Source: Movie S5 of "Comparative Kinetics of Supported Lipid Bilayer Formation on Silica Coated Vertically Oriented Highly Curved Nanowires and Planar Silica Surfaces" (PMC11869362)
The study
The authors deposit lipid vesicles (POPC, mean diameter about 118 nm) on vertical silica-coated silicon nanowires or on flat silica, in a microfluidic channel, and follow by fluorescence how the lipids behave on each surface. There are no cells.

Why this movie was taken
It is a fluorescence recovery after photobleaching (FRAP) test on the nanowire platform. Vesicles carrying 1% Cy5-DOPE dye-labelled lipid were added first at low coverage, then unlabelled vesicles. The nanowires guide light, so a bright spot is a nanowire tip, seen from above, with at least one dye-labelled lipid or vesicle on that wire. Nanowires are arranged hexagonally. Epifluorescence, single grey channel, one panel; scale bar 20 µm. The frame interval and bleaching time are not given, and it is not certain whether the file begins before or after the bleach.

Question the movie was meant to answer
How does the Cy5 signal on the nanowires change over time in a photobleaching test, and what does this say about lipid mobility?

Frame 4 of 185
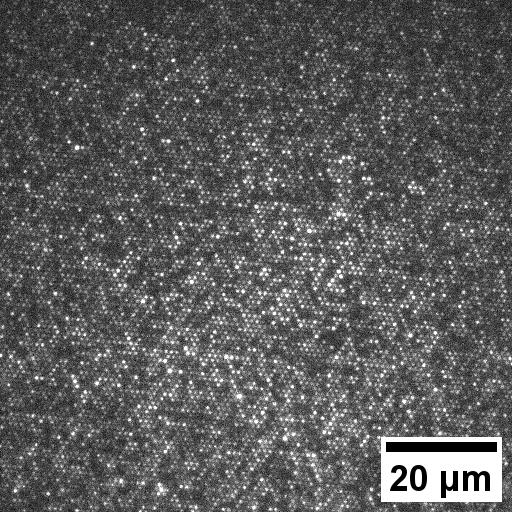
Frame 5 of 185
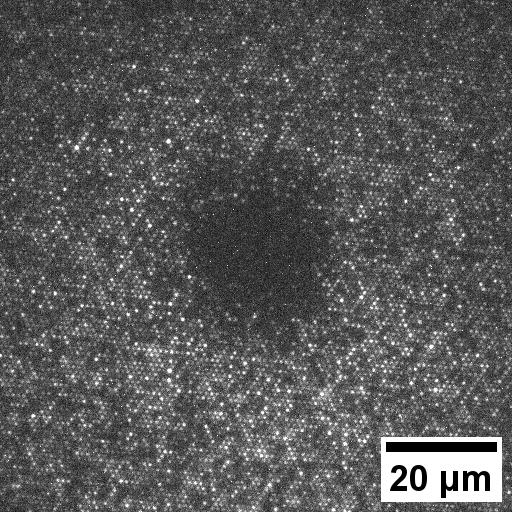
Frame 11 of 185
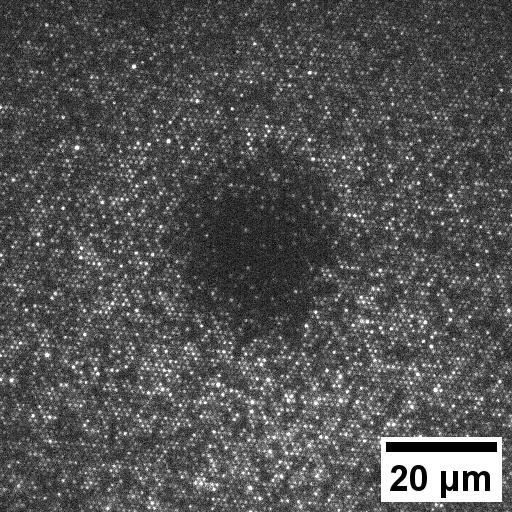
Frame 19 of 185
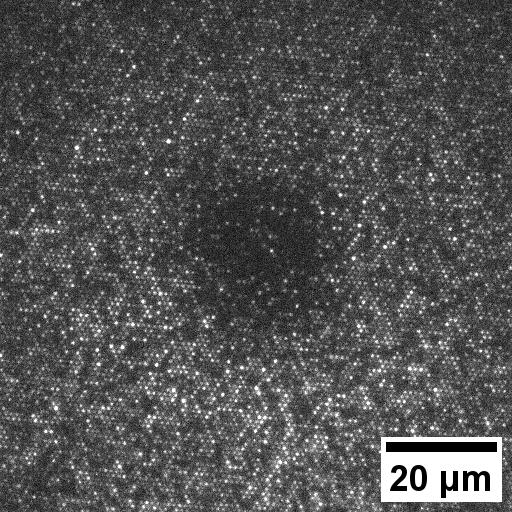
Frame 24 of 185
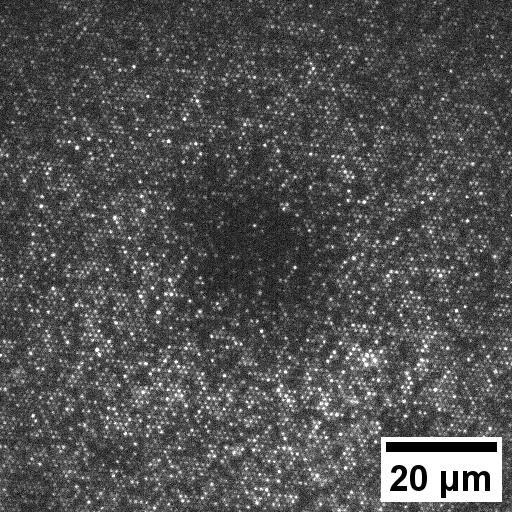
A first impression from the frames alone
The first dye in the nearly empty core lights single isolated wires rather than smears over several neighbours. In frames 11, 16, 19 and 24 the core is dark enough for individual visitors to stand out, and most appear as one discrete wire tip with dark neighbours. The notes' estimate of about 0.8 µm² per frame and a wire spacing near 1 µm would let a freely diffusing lipid cross more than one wire spacing per frame, so it should spread its light over several wires if the exposure fills most of the interval. Either the exposure is short compared with the interval, or Cy5-DOPE pauses on a wire (long side branch, tip, curved membrane or defect) and then moves on quickly. The second reading would mean trap-and-hop transport, with each wire as a temporary reservoir. This is different from the permanently bright wires.

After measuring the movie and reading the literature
Single dyed lipids light one wire each
In the bleached hole, returning dyed lipids often appear as single lit nanowires, but freely moving lipids should look like this, because the camera was open for only 0.1 s of each second and a lipid typically needs about a second or more to leave a wire.

When the centre of the dyed bilayer is bleached, the first dye to return shows up as single bright wires. This is real. In frames 7-24 of one movie, 254 of 3420 wire-frames were bright, against 9 of 3420 points between wires. Of those 254, 138 (54%) had no lit neighbour, and neighbours were about as often lit as those of dark control wires. No second movie allowed this count: the other nanowire FRAP movie has too much dye.

The first reader offered a short exposure, or lipids that pause on a wire and hop. One test went against a simple account. With steady brightness, freely diffusing lipids should stay lit into the next frame in 61% of cases; the core shows 87 of 238 (37%, range 29-44%). Flicker during a visit brings the simulation to 34-39%, but I assumed that flicker. It resembles the paper's fast streptavidin traces and is untested for Cy5 lipid. The error is towards shorter stays, the opposite of trapping.

The rest fits free motion. Exposure was 100 ms at one frame per second. Each wire is a 2.26 µm side branch. In a pause-free model with the published D of 1.17 µm²/s, a lipid has an 87% chance of still being on its wire 0.1 s later, needs about 1.2 s for a 50% chance of having left, and almost never reaches a neighbour within one exposure. No smear should be expected. The model also predicts wire memory of 0.635 and 0.407 at 2 and 3 s relative to 1 s; over 8109 wires the movie gives 0.617 and 0.423. One of two other nanowire movies agrees (0.60, 0.40); the dense one is shorter (0.48, 0.25), unexplained. The rough D leaves room for error in this match.

Pauses of 2 s that dominate the stay are rejected: they predict 0.89 for the first ratio, and 50-59% persistence even with strong flicker. Rare or brief pauses shift the ratio only to 0.67-0.70 and cannot be excluded. Isolation is no test of pausing: at similar density, free and paused lipids give similar shares.

So each wire is a temporary reservoir, as the first reader supposed, but geometry alone can make it one. The paper already says that single lipids diffuse on and off wires (Fig. 4c IV; Fig. S4), that only some wires are lit per frame (Fig. S3), and that burst length reports residence (Fig. S6). Theory of spines gives the same principle. What remains is a neighbour count in one bleached core: an ordinary result.

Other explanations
1) Long pauses (2 s, most of the time on a wire), then hopping: about 3%. Against: they give C(2)/C(1) = 0.89 (data 0.61-0.62) and persistence of 0.88, or 0.50-0.59 even with strong flicker (data 0.29-0.44).
2) Rare or brief pauses on top of free diffusion: about 25%, not excluded. Pauses of 2 s, 0.5 s and 0.05 s taken about 17-20% of the time on a wire give C(2)/C(1) = 0.69, 0.70 and 0.67, against 0.64 for free motion. The data (0.61-0.62) lie nearer free motion, but the uncertainty in D is as large as these differences.
Isolation itself does not separate these: at similar density, free and 2 s-paused lipids give 0.26 vs 0.22.
3) Noise spikes: rejected, 254 vs 9 hits.
4) Permanently bright wires: not the main source, as 122 of 167 runs last one frame. The memory remains after dropping the 10% of wires with most long-lag memory, though it is then shorter (0.571, 0.348).
5) Adsorbing or surviving vesicles: unlikely after at least 20 min of rinsing and with short runs; not tested directly.
6) Display clipping: further clipping at the 90th percentile leaves 0.601 and 0.406.

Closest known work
Nearest: PMC11869362 (source, opened): same wires and the same single-lipid on/off reading. Left over: only the neighbour count in one bleached core and the geometry-based memory prediction.
- PMC3365919 (Diffusion laws in dendritic spines, opened): residence time of a Brownian particle in a protrusion depends on geometry, strongly on neck length. Same principle; theory, spines with heads.
- PMC5746819 (curvature and lipid mobility, opened): in simulated FCS the added area of a membrane bud lengthens dwell (12.3 to 20 ms) at unchanged D. Same principle; 100 nm buds.
- PMC3704785 (anomalous diffusion in spiny dendrites, abstract opening seen in search, not opened): trapping in side branches.
- PMC12322720 (digital detection on nanowires, abstract opening seen, not opened): single-emitter localization in a streptavidin-biotin assay.

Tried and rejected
- Lag-0 variance was not used to judge residence (camera and shot noise).
- Core autocorrelation in frames 7-24: biased negative by mean subtraction over 18 frames; lag-2 ratio 0.375, below the model, not relied on.
- Run counts in a check cover frames 7-30; replaced by frames 7-24.
- Core simulations in a check had few events and in a check overfilled the core (0.16-0.21 bright); density-matched runs in a check replace them.
- The steady-brightness free model failed on persistence; standing-wave brightness did not repair it; assumed flicker did.
- si_002 memory depends on processing (0.41-0.67); no diffusion constant taken.
- Planar sites used the nanowire lattice as dummy positions.
- Not possible from this paper's data: other wire lengths or diameters, faster frames of the Cy5 lipid.

